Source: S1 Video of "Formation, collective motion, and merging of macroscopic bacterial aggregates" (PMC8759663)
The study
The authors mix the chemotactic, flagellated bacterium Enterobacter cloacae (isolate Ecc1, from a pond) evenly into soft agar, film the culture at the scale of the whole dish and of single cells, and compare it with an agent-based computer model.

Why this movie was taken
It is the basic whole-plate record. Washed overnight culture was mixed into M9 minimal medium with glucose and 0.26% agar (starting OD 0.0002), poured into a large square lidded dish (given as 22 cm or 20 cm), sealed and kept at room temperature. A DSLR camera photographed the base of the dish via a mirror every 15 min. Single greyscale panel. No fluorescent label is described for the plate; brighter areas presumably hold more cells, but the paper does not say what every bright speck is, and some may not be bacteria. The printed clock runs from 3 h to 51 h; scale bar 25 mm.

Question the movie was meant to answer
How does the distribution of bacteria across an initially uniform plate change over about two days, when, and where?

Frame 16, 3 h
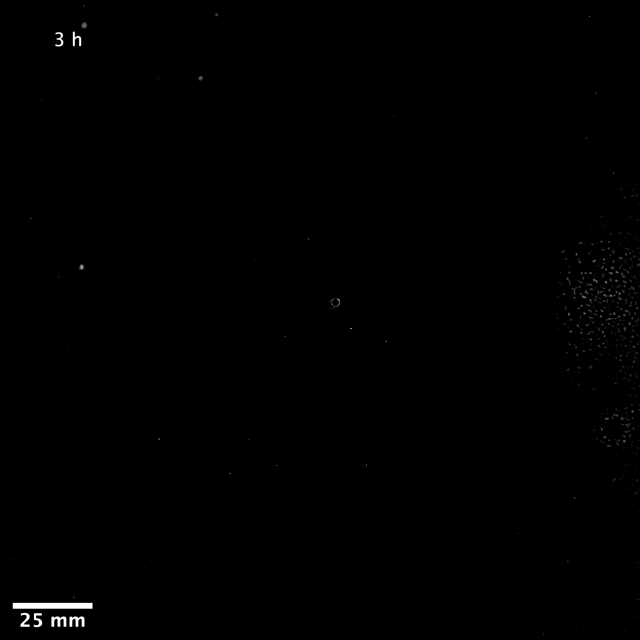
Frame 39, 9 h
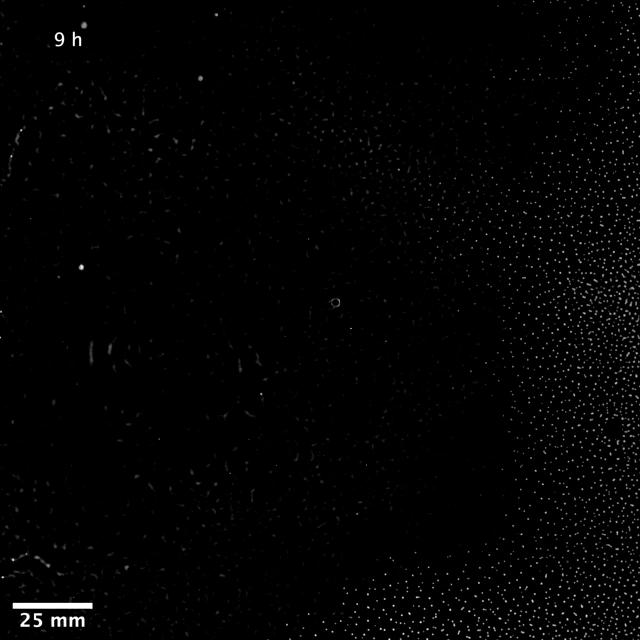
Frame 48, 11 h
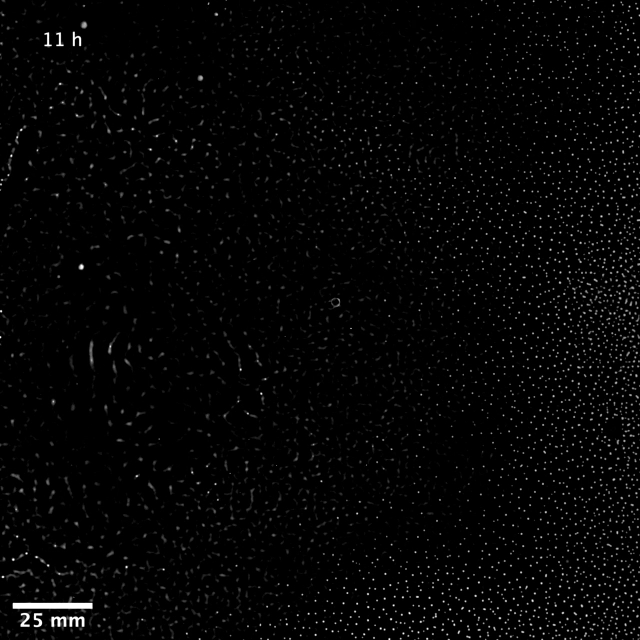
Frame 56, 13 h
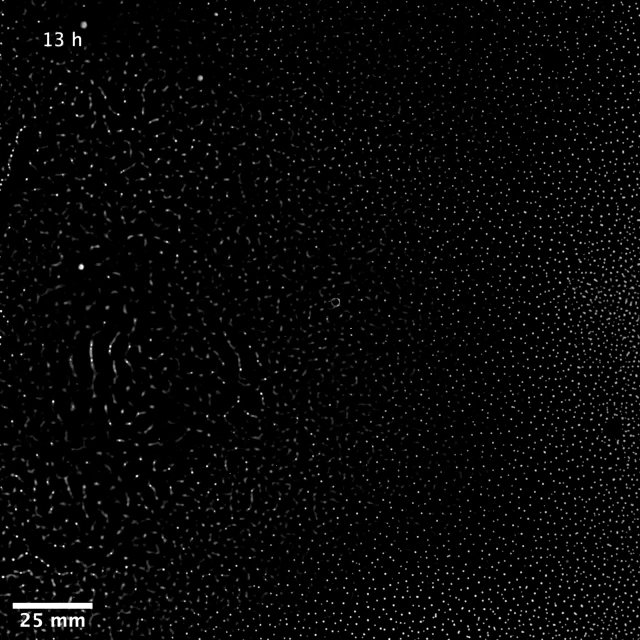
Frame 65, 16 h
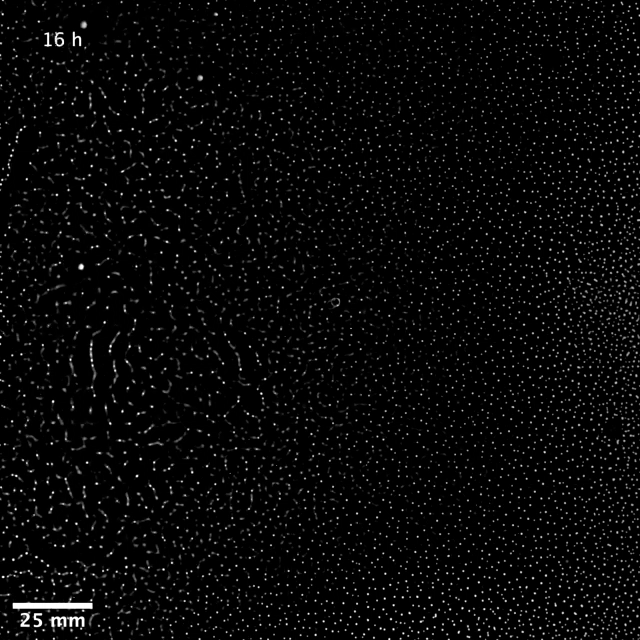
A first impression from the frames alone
Cluster spacing follows onset time: early regions form a fine lattice, late regions a coarse one that begins as strings. The frames show closely packed spots where clusters appear first (about 1.6 mm nearest neighbour in the edge patch). The region that condenses last is wider and begins as arcs and strings. The difference lasts until collapse. Earlier notes give mean spacing of about 2.5 mm on the early side and about 3.6 mm on the late side at 19 h. The plate was seeded uniformly, so one hidden variable may set both when cells aggregate and at what wavelength. Candidates are agar depth on a tilted plate, temperature, oxygen, gel stiffness or cell density (inference). A pure density threshold would explain the delay, but it would not by itself explain spots versus strings.

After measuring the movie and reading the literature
Cluster spacing follows plate position, not start time
In this one plate, bacterial clusters sit closest together along the right edge and widest apart on the left, but the time a region starts clustering relates to its spacing only near the right edge, and five hand-picked string-like clusters were early on their side, not late.

The first reader proposed that early clusters pack finely, late ones pack coarsely and begin as strings, and that one hidden variable sets both. The decisive tests, measuring depth or temperature, rotating the dish or filming onset in a replicate, cannot be run here. Everything below comes from one plate.

The spacing gradient is seen. At about 22 h mean spacing falls from 3.3 mm on the left to 2.3 mm at the right edge; at 37 h it is 3.9 against 2.4 mm, at all detection thresholds tried. The authors already report and map it (S3 Fig). It is not clearly repeated in the two independent S2 crops, which are small.

The link to onset mostly fails. Over 385 tiles onset and spacing correlate at 0.45, but about zero once position is allowed for, and onset maps shifted along y do as well. In 285 left tiles rho is 0.04. Among 192 tiles of near-equal onset, spacing still grades from 3.1 to 2.7 mm and aspect ratio from 1.65 to 1.11. Against my reading, the 100 right-hand tiles do show the link (0.71; 0.33 after position), though it weakens under strict detection and is gone after position at 37 h in the strictest case. Left onsets vary little, which limits power, and position may stand in for a hidden cause.

Strings are in the right place but not late. New clusters are more elongated on the left. Five of five hand-picked arcs appear at frames 26-33, against 44 in a neighbouring box and 40 mid-plate; choosing visible arcs favours early detection. By half-maximum the left is slightly later than the middle. Wider spacing in early left tiles is not robust and is not claimed.

The best reading is two partly separable influences, one grading spacing and shape, one setting start times, overlapping at the right edge. The cause of each is untested. One variable with a saturating effect on onset is less likely but not excluded; a front spreading from the right edge is possible for that patch, since E. cloacae aggregates form outward from a point inoculum in PMC6098138.

What is left beyond the source paper is a mostly negative comparison and the early arcs. Figs 3 and 5, S5, S7, S18 and S2 Appendix were left unopened when calls ran out, and two classic theory papers were unavailable. Novelty is therefore limited and interest low.

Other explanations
R1: one hidden variable sets onset and spacing plate-wide, 15%. For: rho 0.45 over 385 tiles, 0.71 in 100 right tiles. Against: 0.04 in 285 left tiles; gradient at equal onset in 192 tiles. Survives only if onset saturates.
R2: a right-edge effect (warmth, oxygen, depth or extra cells) makes that patch fast and fine, with the left gradient separate; this is a version of the best explanation, about 15% as the whole story. For: faster rise (5 against 12 frames). An initial density difference alone would need roughly 30-fold, taking about 7 h of delay and the paper's 0.48 per h (inference).
R3: a front spreading from the right edge lays down spots, up to 20% for that patch (overlaps R2). For: onset moves inward about 75 mm in about 26 frames in rows 240-320; E. cloacae aggregates form outward from a point inoculum (PMC6098138). Against: independent onset elsewhere; no band seen, though the movie may hide diffuse bands.
R4: optical or processing artefact, under 5% for the spacing gradient. Against: stable to thresholds; the authors' own map agrees (S3 Fig). Keystone cannot be excluded for a small part. The flash frame 79 was replaced by the average of its neighbours.
R5: merging makes the left coarse. Adds to it later (3.3 to 3.9 mm) but the gradient is present by frames 56-78.

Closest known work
Nearest opened: PMC8759663 (source). Same plate; already maps the density gradient (S3 Fig). What is left as new is only the mostly negative onset-spacing comparison and the early timing of the arcs, in one plate.
PMC6098138 (opened, passages): E. cloacae aggregates form from the centre outward after a swarm band; sequential onset as here, but point inoculum; no onset-spacing test found in passages read.
PMC3789734 (opened, passages): simulated self-attracting bacteria form spots and coarsen; same mechanism class, no plate-scale onset gradient.
Not opened: PMC6448878 and PMC6002128 (seen in search). PMC1299514 (Brenner 1998) and PMC1689676 (Tyson 1999) were tried but are not in the open collection, so absence from the classic theory is untested.

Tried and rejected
Three onset definitions were compared in a check and two of them by region, with four thresholds; conclusions agreed except that rho in the right quarter weakens with strict detection. Nearest neighbour was set aside for L because string-born pairs bias it low. The first box for the left arc missed it (onset 47) and was corrected (32 and 28). Wider spacing in early left tiles was dropped as a claim: it depends on the onset definition and disappears for interior tiles with absolute onset. Left early and late thirds hardly differ in aspect ratio (1.65, 1.57). Collapse time: rho -0.15 with onset and 0.04 with L, -0.31 with onset on the right, 86 tiles censored. First S2 scale-bar search failed, redone. Positive control: the same method finds a link in the right quarter. Needed but not possible here: depth or temperature map, rotated dish, wedge plate, replicate with onset filmed.

